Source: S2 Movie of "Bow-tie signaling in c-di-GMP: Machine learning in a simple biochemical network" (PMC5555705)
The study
The authors combine clinical isolates, laboratory evolution and mathematical modelling to study the network controlling c-di-GMP, an intracellular messenger that regulates biofilm formation and swarming, a collective movement over soft agar.

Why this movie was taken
It belongs to experiments in which strains are kept on swarming plates for longer than a day. Left dish: fleN*, a strain derived from laboratory strain PA14 with a point mutation, FleN(V178G), isolated in an earlier swarming evolution experiment; FleN works with FleQ in the c-di-GMP-responsive switch for flagella and biofilm genes. Right dish: fleN*ΔwspF, the same background with wspF deleted; WspF is part of the surface-sensing Wsp system, which controls the c-di-GMP synthase WspR. Whole Petri dishes of soft agar (swarming medium, 0.5% agar) are filmed side by side in greyscale, with no fluorescent marker. The printed clock is hh:mm and runs from 00:00 to 49:50, about 10 min per frame. There is no scale bar.

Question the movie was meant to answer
Does each strain spread over the agar during about 50 h, and if so, when and in what pattern?

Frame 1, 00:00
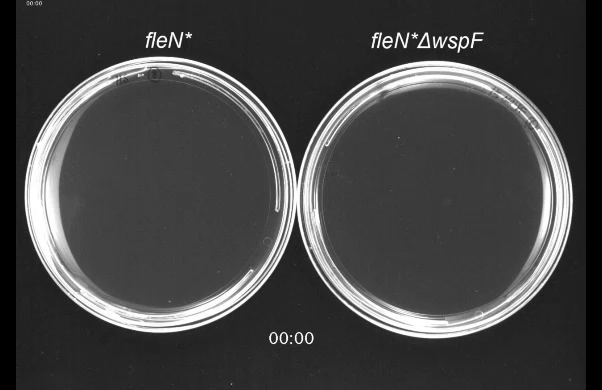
Each dish holds a *Pseudomonas aeruginosa* population whose choice between moving over the agar and settling into a biofilm depends on c-di-GMP. In other work, swarming cells use polar flagella and a film of secreted rhamnolipid surfactant, made once the population is dense enough, to travel together over soft agar. High c-di-GMP opposes this: it acts on FleQ, which works with FleN, to lower flagellar gene expression and release matrix genes. FleN normally limits flagellar number, and evolved fleN mutants are known as multiflagellated hyperswarmers that form poor biofilms. WspF normally damps the Wsp surface sensor, so deleting it should keep WspR active and c-di-GMP high. The right dish therefore sets a motility-promoting mutation against a strong push toward biofilm, and the long recording asks whether that blocks swarming or only delays it.

At 00:00 neither population has produced a visible colony or swarm: both agar surfaces are evenly dark, and the bright arcs belong to the dish walls. Because contrast comes from light scattered by dense cells and matrix, the inoculum, probably near each centre, is likely still too sparse to see. The two strains are indistinguishable now, which gives a clean baseline but says nothing yet about their motility or c-di-GMP levels.

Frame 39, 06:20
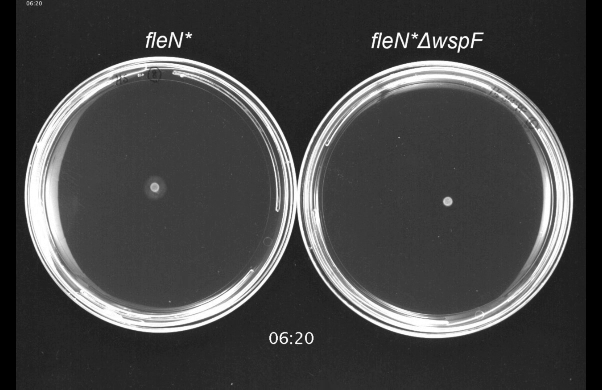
Both populations first grew in place, then *fleN\ began to spread while *fleN\*ΔwspF* stayed put. Each inoculum becomes a visible spot near the dish centre by about 01:20 and thickens in parallel until about 04:40, so the strains accumulate biomass at roughly similar rates, and a gross growth defect is unlikely to explain what follows. At about 05:00 the middle of the *fleN\ colony suddenly scatters less light, by roughly 40% within 20 min, leaving a brighter ring at its edge, just as a thin, dim halo appears around it. By 06:20 the halo is more than twice as wide as the dense core. Division alone had widened the spot only slightly before, so this fits the onset of swarming: a crowded colony probably now secretes enough rhamnolipid to wet the agar, its pile slumps, and flagellated cells move out in a thin layer. Wetting could also change how the core scatters light, and the halo could be partly surfactant fluid running ahead of the cells.

The *fleN\*ΔwspF* colony shows neither core dimming nor halo. It keeps brightening, compact and sharp-edged, as expected if unchecked WspR keeps c-di-GMP high and holds cells in matrix, though a delay is still possible.

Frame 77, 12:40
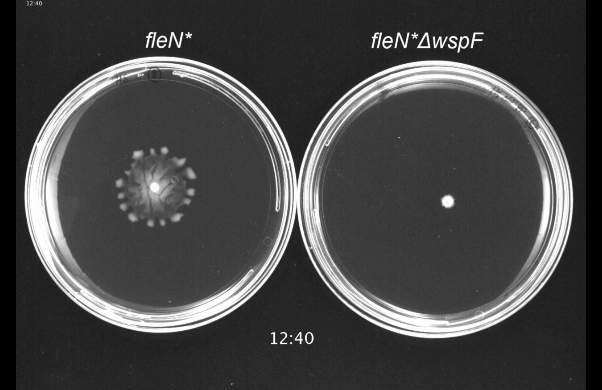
The *fleN\ population is now clearly swarming, and its front has broken into cell-rich fingers. The once-smooth halo becomes lobed by 08:30 and pointed by 10:30. The gaps partly fill by 11:40, then roughly fifteen blunt, dense tips jut from the rim by 12:40. Because the layer itself thickens and develops radial streaks, the early halo was probably a thin sheet of cells and not just surfactant. The swarm more than triples in width, gaining ground fastest in the final hour. Fingering probably arises where small bulges of cells, fed by growth and wetted by rhamnolipid, outrun their neighbours; in other work, surfactant gradients and fluid flow help set such patterns.

The *fleN\*ΔwspF* colony grows denser and slightly wider, so its cells are still multiplying or adding matrix. Its formerly smooth edge has become finely scalloped by 12:40. That could be uneven biofilm growth or the first attempt to spread, so a delay remains possible.

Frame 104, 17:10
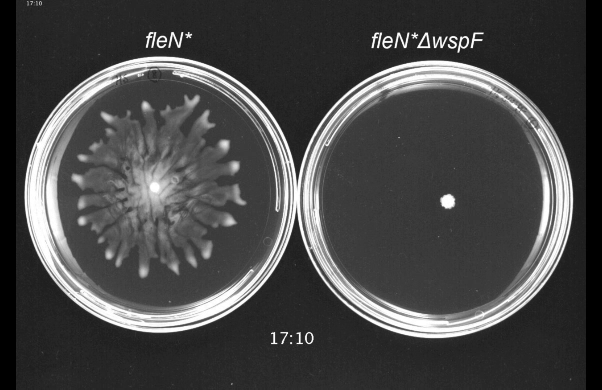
The *fleN\ swarm keeps advancing by alternately broadening and splitting its fingers, roughly doubling in width to span about four-fifths of the agar and cover about half its area. Until about 14:10 the blunt tips mostly widen toward one another, and by 15:00 they form a nearly continuous, toothed rim. Narrow new tips then break out and the front speeds up, leaving long, partly forked tendrils by 17:10. The tips scatter most light, so cells are probably densest there, where fresh agar supplies nutrients. A widening tip may become unstable and split once some of its cells get ahead. Many tendrils stay apart, and dark radial gaps persist behind them; in other work, neighbouring tendrils repel each other, and proposed signals include rhamnolipid gradients and quinolones such as PQS (PMC10540860), though local nutrient depletion could contribute.

The *fleN\*ΔwspF* colony enlarges only slightly and its scallops become coarser lobes, but it sends out no tendrils. That fits mostly growth or matrix build-up under presumed high c-di-GMP. About 12 h after *fleN\ began spreading, its swarming is strongly delayed, if not blocked.

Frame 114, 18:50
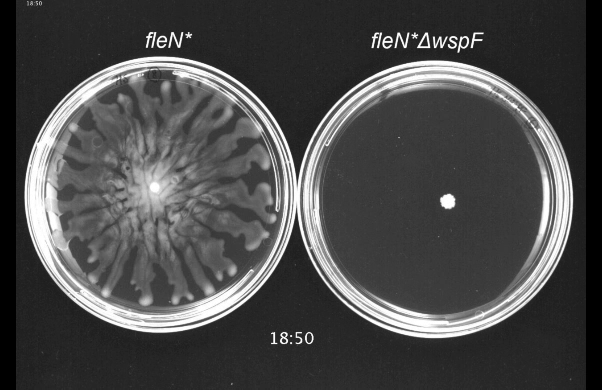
The *fleN\ swarm has crossed nearly all the available agar: its first tendrils reach the dish margin on the side away from the other plate by about 18:00–18:20, and others reach it elsewhere by 18:50. If this is a standard 9 cm dish, tendrils advanced roughly a centimetre in 100 minutes, far more than division in place could achieve, so collective movement must be carrying cells outward. Several dense tips on the side facing the other plate flare into hammerheads from about 18:00, and some then split. The tips scatter less light as they broaden, so the leading cells are probably spreading out faster than growth replaces them. Dark gaps between neighbouring tendrils persist even near the wall, so whatever keeps them apart still acts.

The *fleN\*ΔwspF* colony remains a lobed, compact mound. Its edge creeps outward only slightly and evenly, as expected from growth in place, so its swarming is still suppressed.

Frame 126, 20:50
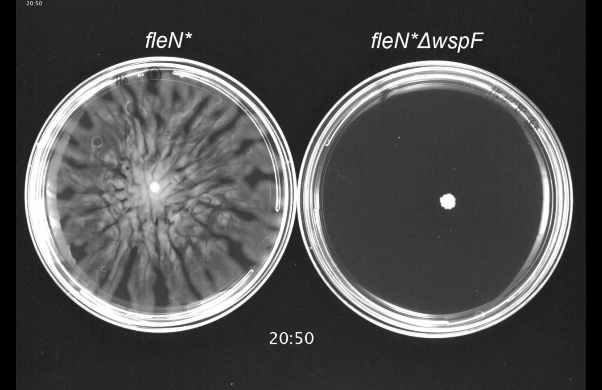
The *fleN\ swarm runs out of fresh agar and changes from outward advance to slow sideways filling. The remaining tips reach the wall between about 19:00 and 20:10, and their dense leading edges fade one after another, with almost none left by 20:30. The tips probably stayed dense only while cells kept moving into open agar, so once the wall stops them the cells likely spread along it and even out into the surrounding layer.

Around the rim, neighbouring tendrils broaden and some join. On the side facing the other plate, two close off a pocket of bare agar by about 19:50. Whatever kept tendrils apart can therefore be overcome at the wall, although the pocket and many radial gaps shrink only slowly and remain open at 20:50. Surfactant, drier agar or depleted nutrients could each discourage entry; the movie cannot separate them.

The *fleN\*ΔwspF* colony shows no detectable spreading, so at nearly 21 h it has still not swarmed, while *fleN\ has reached the wall all round.

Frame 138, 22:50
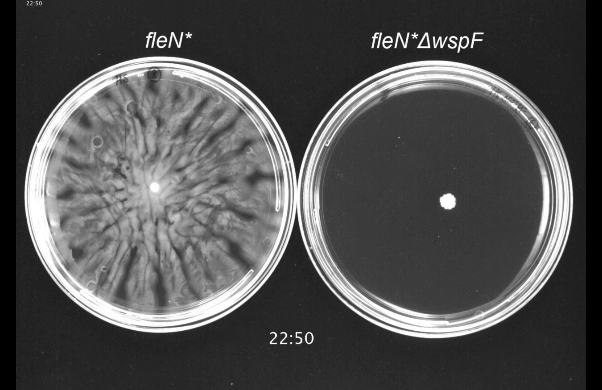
The *fleN\ population, with no open front left, is now filling in and thickening the layer it has already laid down. The outer gaps between tendrils shrink gradually from their edges and their floors grow paler. The enclosed pocket facing the other plate blurs and narrows, and the bare patch by the wall on the opposite side is reduced to a remnant. The layer around the old colony also scatters more light, most strongly in its younger outer part, while the neighbouring agar stays equally dark, so cells or their products are probably accumulating. Division could account for much of this, with residual motility carrying cells sideways.

Because the gaps can be colonised, whatever kept tendrils apart slowed entry and did not bar it permanently, and severe nutrient depletion there becomes less likely. The radial pattern still persists, so cells are not mixing freely enough to erase it.

The *fleN\*ΔwspF* mound gains only about a tenth in area, which fits slow growth or matrix build-up, and sends nothing out. With bare agar all around it, lack of space cannot explain its failure to swarm by nearly 23 h.

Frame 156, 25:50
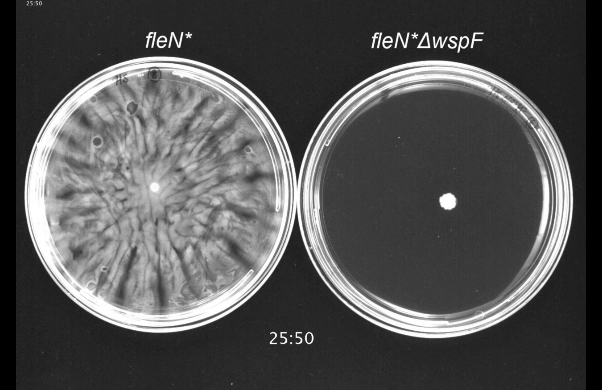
The *fleN\ population continues its slow infilling, with no new wave of movement, while its oldest part passes its peak. Over three hours the dark gaps near the rim grow narrower and paler, including the pocket facing the other plate and the remnant patch on the opposite side, and the middle and outer layer scatters clearly more light. The layer nearest the old colony, in contrast, stops brightening at about 23:30 and has begun to fade slightly, as has the colony itself. Biomass is therefore probably still accumulating where cells arrived last and have most nutrients left, but no longer where they arrived first. These changes are far slower than the earlier advance, so growth in place with some local spreading explains them better than renewed swarming.

The main streaks and junctions keep their positions, so there is little large-scale flow or mixing. The movie does not show individual cells or their c-di-GMP, so it cannot say whether they are switching toward biofilm.

The *fleN\*ΔwspF* colony remains a compact, lobed mound that widens very slowly. Its edge facing away from the other plate has become slightly blurred, but it has no tendrils and has still not swarmed after nearly 26 h, though a later escape remains possible.

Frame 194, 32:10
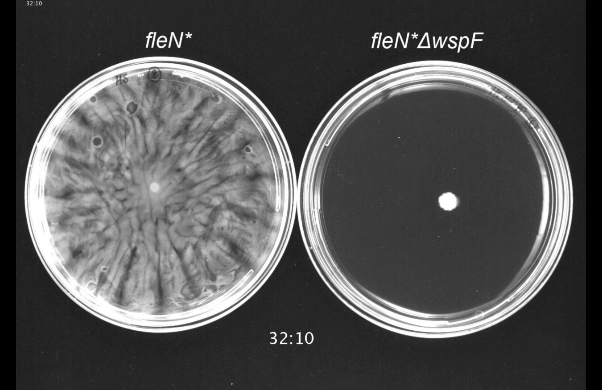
The *fleN\ population is now changing mainly in place, and the loss of light-scattering material sweeps from its oldest to its youngest part. The layer near the old colony is already fading, the middle peaks at about 26:20 and the rim at about 28:00, after which all of it dims while the other plate's agar stays equally dark, so lighting is an unlikely cause. The order follows how long cells have been in each place, which points to ageing of the layer: starved cells may be lysing, thinning out or making light-absorbing pigments such as phenazines; the movie cannot separate these. The gaps near the rim soften a little, but the radial streaks hold their positions, so net biomass accumulation has probably ended.

The *fleN\*ΔwspF* colony becomes slightly wider and its lobes partly merge into a rounder outline, as expected if cells and matrix fill the notches. A faint, dim fringe along its edge facing away from the *fleN\ dish is clear by 28:10 and widens slowly to 32:10. This may be the first thin layer of cells, or surfactant fluid, leaving the mound. The fringe is still too small to call swarming, but it makes a long delay more plausible than a complete block.

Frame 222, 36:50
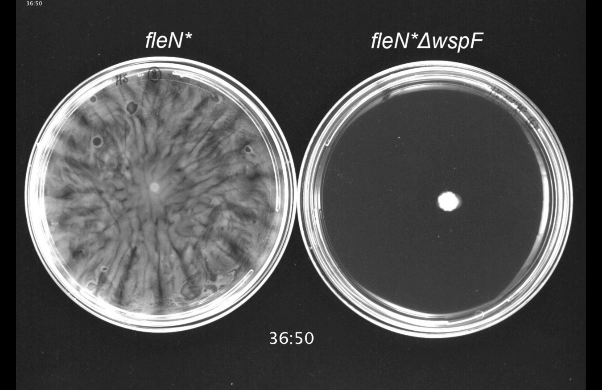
The *fleN\*ΔwspF* population gives its first hint of escape at the end of this interval. At about 36:50 a faint, narrow spur just emerges from one point on the mound's edge, on a different side from the fringe. It is too short to identify, but a local outgrowth of motile cells would look like this. The rest of the mound widens only slightly, its lobes still packed. The dim fringe facing away from the other plate extends a little, so it is probably real material leaving the edge. Yet over more than 4 h it gains less ground than the *fleN\ halo did in its first hour, which fits cells still largely held in matrix. Surfactant fluid remains possible for the fringe, and swarming is not yet established.

The *fleN\ population is past its peak everywhere and keeps losing light-scattering material, or gaining absorbing material, in place. The layer continues to dim from centre to rim, and the old colony contrasts less with its surroundings, while the neighbouring bare agar stays equally dark. Starved cells may be lysing, or pigments accumulating; loss of water from the film is another possibility. The radial streaks stay where they were, so no collective flow is redistributing cells.

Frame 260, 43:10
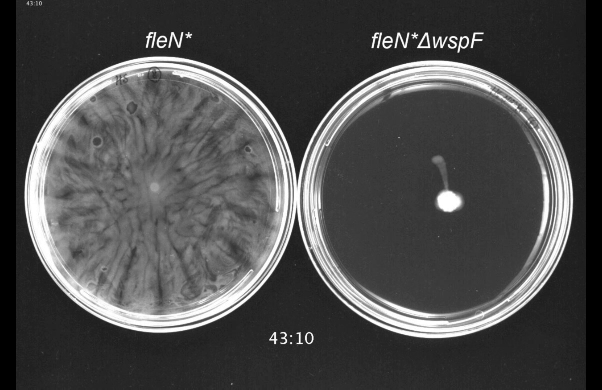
The *fleN\*ΔwspF* population now produces a genuine outward migration, but from a single point on its edge. The spur of 36:50 is a clear, thin tendril by about 38:10, lengthens steadily, and by 43:10 reaches about three colony radii beyond the mound. If the dish is 9 cm wide, it has advanced roughly 11 mm in just over 6 h while the mound widens only slightly, so division in place cannot explain it and swarming is likely. Its speed rises to about 2.5 mm per hour, then falls after about 42:40 as the dense tip widens.

Most of the mound stays put, so the block has probably been broken locally. A suppressor mutation that lowers c-di-GMP, perhaps by disabling WspR or another Wsp component, could have given a small lineage back its motility. A locally wetter surface or a non-genetic low-c-di-GMP state is also possible; sequencing could test the first idea. The tendril did not arise from the earlier fringe, which is on a different side and creeps only slightly.

The *fleN\ layer keeps dimming in place, with its streaks unmoved.

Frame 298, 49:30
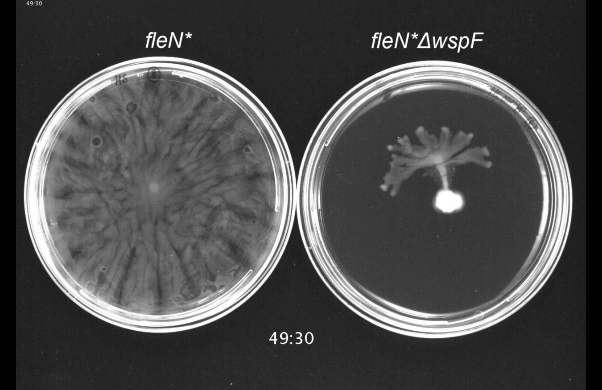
The *fleN\*ΔwspF* outgrowth becomes a full swarm, while the mound it came from stays put. Its widened tip flattens into a cap by about 44:30, when a separate side branch also buds just below it; the cap's rim splits into fingers by 46:20, and by 49:30 it is a fan of about a dozen dense-tipped tendrils, roughly four times as wide as the mound. These cells have regained the main features of *fleN\ swarming: dense leading tips, repeated splitting and dark gaps between neighbours. The outermost tendrils on one side curve back toward the level of the mound, and thin skirts creep out from the stalk, so the fan now spreads largely on its own, probably fed by growth on fresh agar.

Sustained swarming well beyond the exit point makes a locally wet patch an unlikely full explanation. It favours a heritable change, probably a mutation lowering c-di-GMP, although a persistent non-genetic state remains possible. In other work, local flares breaking out of PA14 colonies in viscous agar after 48 h proved to be mutants (PMC13556257). The mound's other edges still do not swarm, so a general release of the population at this age is unlikely.

The *fleN\ layer continues to dim without moving.

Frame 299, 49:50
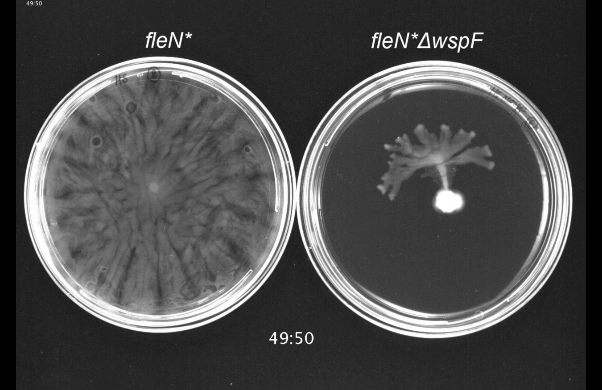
The swarm escaping from the *fleN\*ΔwspF* mound is still advancing when the movie ends. In 20 min its leading tips move outward by roughly a millimetre if the dish is 9 cm wide, and some broaden or notch as if about to split. That pace matches the *fleN\ swarm at about 12–14 h and is about half its fastest advance, so these cells have regained much, but not visibly all, of their parent's speed; older, drier agar could also slow them. Bare agar remains ahead, so space is not yet limiting. The mound itself and the *fleN\ layer show no detectable change.

Over 50 h, *fleN\ swarmed from its whole edge from about 5 h and reached the wall by about 20 h, whereas *fleN\*ΔwspF* stayed compact until one point broke out near 37–38 h. Losing WspF therefore suppresses swarming strongly, but the block can be escaped. A mutation lowering c-di-GMP remains the likeliest cause; sequencing cells from a tip and from the mound, and measuring their c-di-GMP, would test it.

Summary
*Pseudomonas aeruginosa* swarms when crowded, flagellated cells move together over a surfactant-wetted surface; high c-di-GMP favours matrix and biofilm instead. Both inocula first grew into similar visible colonies (about 01:20–04:40). *fleN\ then spread from its whole edge, its core dimming as a halo emerged at about 05:00, with fingers by 12:40 and long, dense-tipped tendrils by 17:10. Its tendrils reached the wall between about 18:00 and 20:10. With no open front left, the population filled many gaps and thickened. It peaked near the centre at about 23:30 and at the rim at about 28:00, then dimmed in place while its radial streaks held position.

*fleN\*ΔwspF* formed a compact, lobed, slowly widening mound, as expected if loss of WspF keeps WspR active and c-di-GMP high. A faint fringe was clear by 28:10 but crept only slightly. At about 36:50 a spur emerged on another side; it was a clear tendril by 38:10, formed a cap with a side branch by about 44:30, fingered by 46:20, and was a broad, still-advancing fan at 49:50. The mound itself never swarmed as a whole.

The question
Yes, both strains spread, but at very different times and in different patterns. *fleN\ spreads radially from about 05:00 (halo clear at 06:20), branches into tendrils (17:10) and reaches the wall all round by about 20 h (coverage still shown at 22:50). *fleN\*ΔwspF* stays compact at 17:10 and 22:50, shows only a small fringe and a first spur at 36:50, then spreads from that one point into the one-sided fan seen at 49:50. The movie answers when and in what pattern clearly for these two plates. It does not show why, because neither c-di-GMP nor genotype is visible. One plate per strain cannot show how reproducible the late escape is, but in the companion S1 movie a related strain, *fleN\*wspF\, also stays compact and then sends out separate tendrils from about 24:30, from several points on its edge; the authors' caption attributes that escape to mutations.

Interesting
First, the late swarm leaves from one point and keeps spreading well beyond it. This suggests a heritable escape, probably a suppressor mutation lowering c-di-GMP; confidence is moderate, helped by the companion movie, where escape comes earlier and at several places. Sequence cells from tips and mound, measure their c-di-GMP, and re-swarm tip cells after growth away from the plate. Replicate plates should break out at varying times and places if mutation is responsible.

Second, neighbouring tendrils stay separate on open agar, yet many gaps later fill. The separation is clear; its cause is not. Rhamnolipid gradients and quinolone signals are both proposed in other work (PMC10540860). Image surfactant, quinolones and nutrients across gaps, and test a rhamnolipid-deficient *fleN\ strain with and without added rhamnolipid.

Third, the *fleN\ layer dims from centre to rim, beginning at about 23–28 h, in the order in which cells arrived. In the companion movie the late-swarming *fleN\*wspF\ layer brightens until about 45 h and then dims, although *fleN\ beside it has been dimming since about 25 h. The dimming therefore seems to follow the age of the layer, and shared lighting is an unlikely cause. Lysis, absorbing pigments such as phenazines, or drying of the film remain possible. Viable counts, dead-cell staining, pigment assays and a phenazine-null strain, under controlled humidity, would separate these.

